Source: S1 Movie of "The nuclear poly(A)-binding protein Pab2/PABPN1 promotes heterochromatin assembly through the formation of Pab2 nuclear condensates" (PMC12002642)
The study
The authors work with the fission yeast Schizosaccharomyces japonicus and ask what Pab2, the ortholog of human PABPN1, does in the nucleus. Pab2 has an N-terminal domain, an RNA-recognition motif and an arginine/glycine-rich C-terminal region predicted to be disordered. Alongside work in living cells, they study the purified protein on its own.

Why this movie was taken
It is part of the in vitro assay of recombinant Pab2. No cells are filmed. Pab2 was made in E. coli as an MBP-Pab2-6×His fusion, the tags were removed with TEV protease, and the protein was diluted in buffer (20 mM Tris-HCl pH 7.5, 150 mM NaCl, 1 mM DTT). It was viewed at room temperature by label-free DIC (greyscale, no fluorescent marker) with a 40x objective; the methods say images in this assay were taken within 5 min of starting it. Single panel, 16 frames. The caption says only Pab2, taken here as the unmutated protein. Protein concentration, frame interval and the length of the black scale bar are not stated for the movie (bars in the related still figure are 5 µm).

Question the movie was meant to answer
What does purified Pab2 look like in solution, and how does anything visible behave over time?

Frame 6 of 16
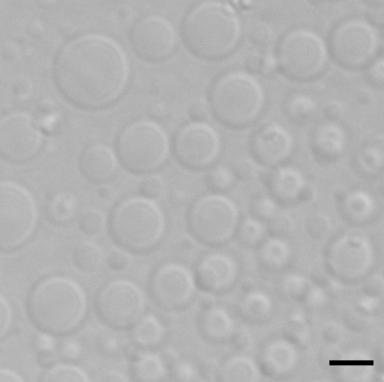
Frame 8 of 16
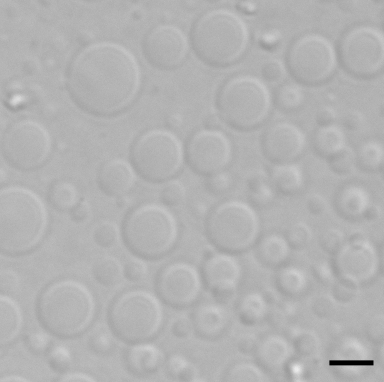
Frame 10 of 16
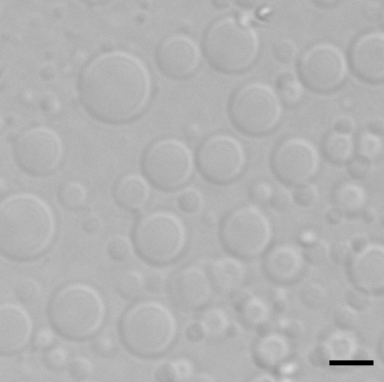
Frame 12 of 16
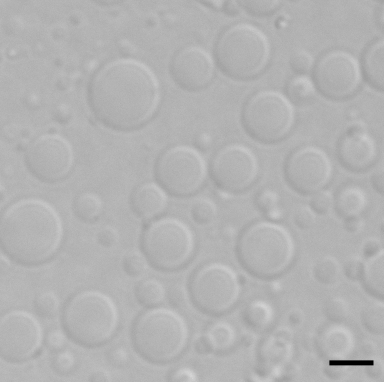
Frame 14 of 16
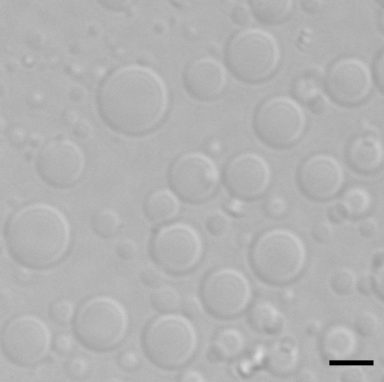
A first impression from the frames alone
Non-merging Pab2 droplets lose a similar fraction of their width, whatever their size. Seen: between mergers nearly all large droplets narrow slowly. My notes put this at about 6-10% from frame 5 to 16, and about 13% for the largest over the whole movie. Distances between several droplet centres do not shrink in step (the largest droplet and the left member of the central pair move apart), so a magnification change does not explain it. Established: Ostwald ripening should enlarge big droplets, diffusion-limited dissolution should shrink small ones proportionally faster, and a focus error would tend to change widths by a similar absolute amount. Inference: a similar fractional loss looks more like deswelling. If the droplets stayed spherical, a 10% loss of width means about 27% of volume. The Pab2 dense phase may expel water as it matures, or evaporation or lamp warming may shift the phase balance. Dewetting from glass or a shape change in depth remains possible.

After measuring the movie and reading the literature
Pab2 droplets shrink in proportion to their size
In one movie, all 14 larger drops of purified Pab2 protein that could be followed over the last five frames narrowed by a similar fraction (about 0.7% per frame) whatever their size; whether they lose water or only change shape was not tested.

What could not be tested comes first. There is one movie, no height or volume information, no protein concentration and no frame time. The one hint of densification that could be sought, a rise in rim contrast, was absent. So the narrowing is seen; its cause is not.

Purified Pab2 forms round drops that merge. Between mergers, the larger ones become narrower. In frames 12-16, when the same window can be used for all, 14 of 14 larger drops narrow, by 0.54-1.01% per frame. In merger-free stretches from frame 5 on, 13 of 13 do, at 7-10% over 11 frames. The biggest loses 13% over the movie.

The loss grows with size so that the fraction stays similar. In frames 12-16 it is a straight line through zero, and three smaller drops fall on it (17 drops, nearly threefold in radius). Equal absolute loss, or faster loss in small drops, fits worse. Not everything agrees. Over frames 7-16 one small drop hardly shrinks, and another does so only if one poor fit is left out; one overlapped drop shrinks twice as fast; one drop near the edge shows no significant loss. One fit setting and a second rim measure give weaker size laws. I therefore claim the rule for the larger drops.

Obvious artefacts are unlikely. Distances between centres keep a scale of 1.002. A known 8% rescale is recovered, and added blur changes widths by under 1%. A slight sharpening shows some focus change, but both rim rings move inward.

Proportional loss speaks against ordinary dissolution and against ripening. It does not separate drops losing solvent from drops keeping volume and growing taller. Drops slide past one another, against firm adhesion, and four fusions fall between flat discs and spheres. A widening gap between glass surfaces would even spare small drops. I put deswelling at 45% and shape change at 35%. Evaporation or re-equilibration after dilution is the simplest driver: no sealing is mentioned in the passage read, and others seal similar condensates in oil for this reason (PMC8595643). Maturation specific to Pab2 gets about 10%.

The paper reports round shape and fusion only. The nearest work, on salt-driven swelling and shrinking of bulk condensates (PMC11733949), leaves this per-drop pattern in Pab2 as the small new part. Z-stacks in a sealed, coated chamber would decide.

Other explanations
(1) Shape change at constant volume (dewetting, rounding, or drops squeezed in a gap that widens): about 35%. FOR: gives equal fractional narrowing; a widening gap would spare the smallest drops, as s1 hints. AGAINST: drops slide past each other, so are not firmly pinned; four of four fusions add as r^n with n=2.52-2.62, between discs (2) and spheres (3), uncertain because partners are out of focus.
(2) Dissolution, diffusion-limited (~1/r) or surface-limited (constant): about 7%. Worse fit in every window for the larger drops; small drops do not shrink faster.
(3) Ostwald ripening as sole cause: under 2%; the largest drop shrinks.
(4) Focus drift as sole cause: about 8%. FOR: slight sharpening is measured. AGAINST: both rings move inward, blur control under 1%, no constant part in the loss. Gaussian blur is not true DIC defocus.
(5) Magnification or resizing: about 2% (centre scale 1.002).

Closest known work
Nearest: PMC11733949 (opened in passages): bulk condensate volume falls or rises with salt, network swelling versus dissolution. Same: volume change through composition. Differs: bulk coacervates, no time course per drop, no Pab2. Left as new: a per-drop, size-independent fractional narrowing in Pab2 over one movie, cause unknown.
PMC12291466 (passages): label-free sizing of PopZ drops over time; they grow.
PMC8595643 (passages): Arg/Gly-rich peptide-RNA condensates sealed in oil to prevent evaporation and evaporation-induced flow; supports the ordinary cause.
PMC8954583 (passage): cites a dextran/PEG droplet on a substrate that shrinks as evaporation proceeds.
PMC7592044 (passages): counter-example; no visible coacervate volume change on drying, by eye.
PMC11258780 and PMC8784639: word searches inside them gave nothing relevant.

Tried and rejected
Uniform magnification. Blur as the cause. Unequal time windows as the cause of the size law (common windows, a check: law holds). Largest drop driving the law (dropped in a check: central exponent 1.14-1.39 across settings and subsets, one interval includes zero). Rim-contrast rise as evidence of densification: not found. Fusion bookkeeping for sphere versus disc: inconclusive. Position dependence of loss: none clear. Small-drop tracking: s2, s4, s8 failed; s3, s7 unreliable. The gain-2 view was saturated. Before frame 5 most drops merge or are poorly focused; only A (1.11%/frame) and G (0.74%) were rated there.

